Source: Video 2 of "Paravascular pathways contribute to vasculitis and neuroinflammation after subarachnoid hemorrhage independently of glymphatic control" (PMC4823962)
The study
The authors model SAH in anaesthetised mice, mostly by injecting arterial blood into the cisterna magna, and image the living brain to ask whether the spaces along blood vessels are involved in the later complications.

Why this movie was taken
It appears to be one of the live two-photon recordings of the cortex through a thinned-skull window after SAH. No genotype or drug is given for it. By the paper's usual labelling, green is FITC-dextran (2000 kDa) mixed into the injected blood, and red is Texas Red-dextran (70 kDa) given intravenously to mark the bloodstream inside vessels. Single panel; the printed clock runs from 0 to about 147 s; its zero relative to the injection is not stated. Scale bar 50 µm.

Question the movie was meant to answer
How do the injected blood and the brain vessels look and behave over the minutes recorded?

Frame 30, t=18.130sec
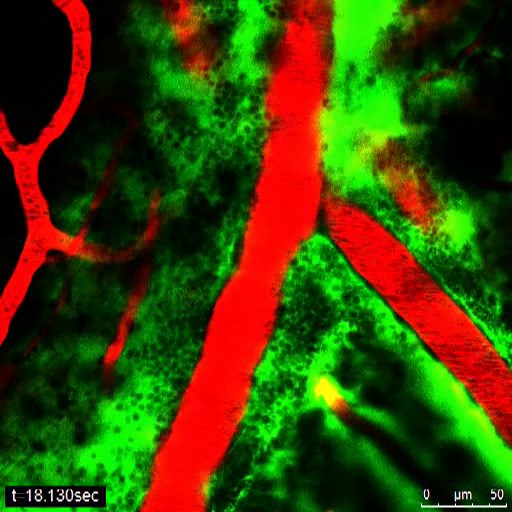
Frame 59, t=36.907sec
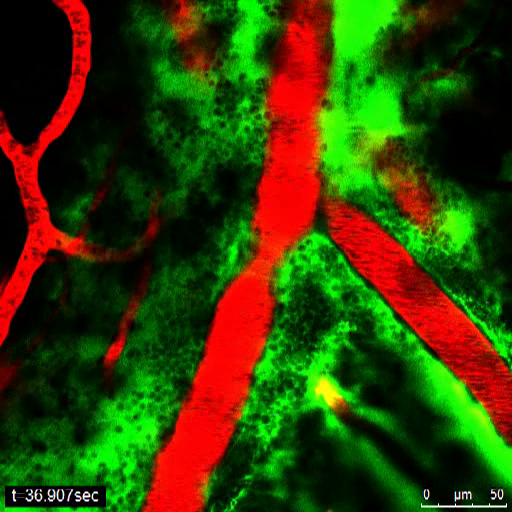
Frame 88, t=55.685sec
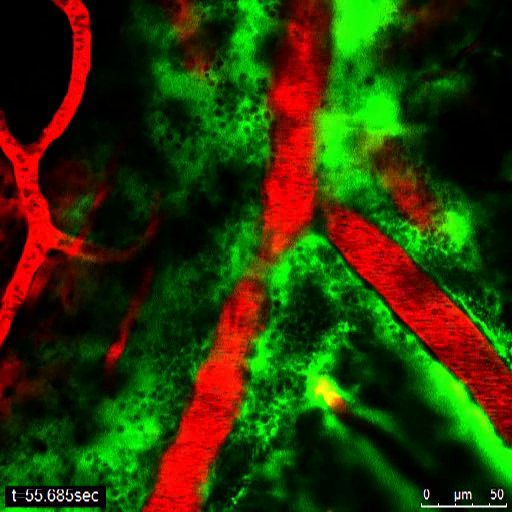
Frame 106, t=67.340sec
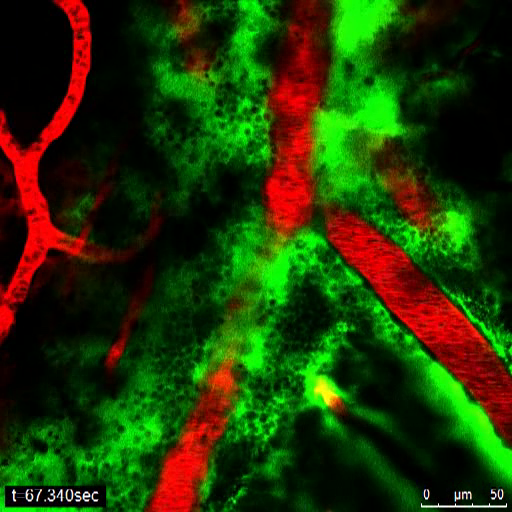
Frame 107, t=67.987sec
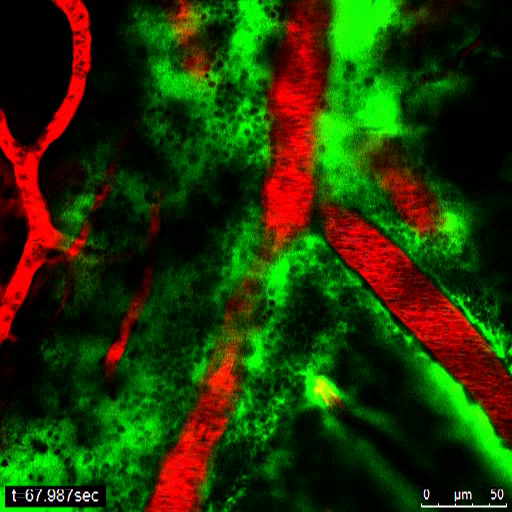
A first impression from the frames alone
One large vessel constricts focally to about a third of its width within a minute, while its close neighbour does not. Seen: a step appears below the meeting point by 12-18 s and deepens to a waist of about 14 µm at 37 s and 11 µm at 56 s, from 31 µm. The oblique vessel stays at 27-28 µm, and the trapped cells between the two keep their pattern until about 67 s, so the layer in view is unchanged. In the deeper plane (from 71 s) the lumen is continuous and streaked but the waist is still 9-10 µm. Known: pial microspasms occur after SAH. Inference: this is local spasm caught as it forms, or focal collapse if the trunk is a vein. Both vessels lie in spilled blood, so contact with blood alone does not explain why only one responds.

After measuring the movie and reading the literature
Brain vessel in spilled blood pinches within a minute
In one living mouse brain surrounded by injected blood, one surface vessel pinches to about a third of its width in under a minute while the vessel beside it narrows only slightly, but this is the very example of vessel spasm that the paper prints in its Figure 3a.

What cannot be tested comes first: this movie has no muscle label, no artery or vein marker, no z-stack and no control without blood. The cause and the vessel types are therefore inferred. The count is one trunk and one neighbour in one movie.

The pinch itself is real. A surface vessel about 32 µm wide narrows just below where an oblique vessel meets it. The width falls below 90% at 15.5 s, halves by 36 s, and is 11.5 µm at 56 s and 9.4 µm at 75 s. The trapped cells between the two vessels still match the first frame at r=0.92 when the trunk has halved, and the waist is still there after the refocus at 68-72 s. Tilting alone does not explain that. It does affect the values from 51 to 68 s, when the segment fades from the plane, and the left field changes earlier than the wedge does.

Two parts of the first reading must be narrowed. The constriction is not purely focal: at 56 s the trunk is also 16% narrower at y=100 and 30% narrower at y=450. And the neighbour is nearly, not wholly, stable. I had first measured it on a line that cut it; measured properly it goes from 28.4 to 27.4 µm at 38 s and 26.6 µm at 56 s, and about 24-25 µm in the deeper plane. That is a few per cent in the first plane, against 53-62% at the waist.

The likeliest account is acute spasm of a pial artery, with a neighbour that may be a vein. The authors make the same claim about the trunk: Figure 3a shows this field at 0 and 75.8 s with an arrow on the waist. My proxies for artery or vein do not settle the rest. The dark rim is no wider on the trunk at the start, against the simple vein idea, and wider only once the trunk has narrowed. No open junction between the lumens is seen in these planes.

Related work shows bottleneck spasms of pial arterioles 3 h after bleeding, and that light-driven constriction of arterioles can stay within tens of microns while venules do not constrict. Video 1 shows slower narrowing in other vessels, with poor edges; Video 3 cannot test the claim.

What remains beyond the paper is the time course of one spasm and an unmentioned neighbour of unknown type. Whether blood contact, spreading depolarization or injury set it off is untested. I score it low.

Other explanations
1. Sinking or tilting with unchanged cross-section: 0.05 as the whole cause. For: red collapses at 56-68 s and the operator appears to refocus; the left field changes early. Against: half width is reached before the wedge layer changes, and the waist is 9-10 µm in the deeper plane. It exaggerates the 51-68 s values.
2. Passive collapse or compression of a vein: 0.07. For: pressure is raised after injection; the early rim does not mark the trunk as an artery. Against: narrow waist with sharp shoulders; the neighbour, also in blood, narrows only a few per cent; the authors name it an arteriole, with no test shown.
3. Trigger other than blood contact, such as spreading depolarization or an injection reflex: 0.3 within the spasm explanation. For: the rest of the trunk narrows too. Against: a local start. No electrical or flow record; untested.
4. The neighbour is an artery branch that resists: 0.25. For: its rim is as wide as the trunk's at first and it lies against the trunk. Against: no open junction seen. Untested.
5. Laser or window injury as trigger: 0.1. No leak seen at the waist by eye; not excluded.

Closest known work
PMC4823962 (source, passages opened): same event, same field, same reading. Left over: the time course in one vessel and the neighbour comparison.
PMC8395146 (passages opened): mouse SAH, two-photon, pial arteriole spasms in bottleneck, pearl-string and global patterns, imaged before and 3 h after SAH. Same kind of narrowing; the onset is not filmed in the passages read.
PMC4037567 (review, passages opened): cites Friedrich 2012, arterioles constricted 22-33% up to three days after SAH.
PMC9481242 (passages opened): light-driven constriction of pial arterioles limited to tens of microns; venules do not constrict. No SAH.
PMC3610342, PMC9259518 (openings only): spreading depolarization and SAH.

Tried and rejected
My own first neighbour measurement was off-axis and clipped by the profile window; withdrawn and replaced by a check. The wall-gap values of a check used the same wrong line for the oblique vessel; replaced by a check, mixed outcome. Fixed-threshold width falls to zero when the segment fades; only half-maximum values are used. Single rows y=320, 400 after 71 s and y=200 early are unreliable. Other vessels as comparison: the left loop is stable in the first plane (9.7-10.6 µm over frames 1-106), but is 6.2-8.5 µm after the refocus; the left stem jumps to 22 µm when neighbouring signal appears; the upper right vessel is out of focus before 68 s. Only the first is usable, and it is of unknown type. Video 1 automated widths fail on the right and, late, the left vessel (zeros) and are not used. No splice apart from the refocus at about frames 106-112. Six searches found no closer paper; they cover openly licensed titles and abstracts only.

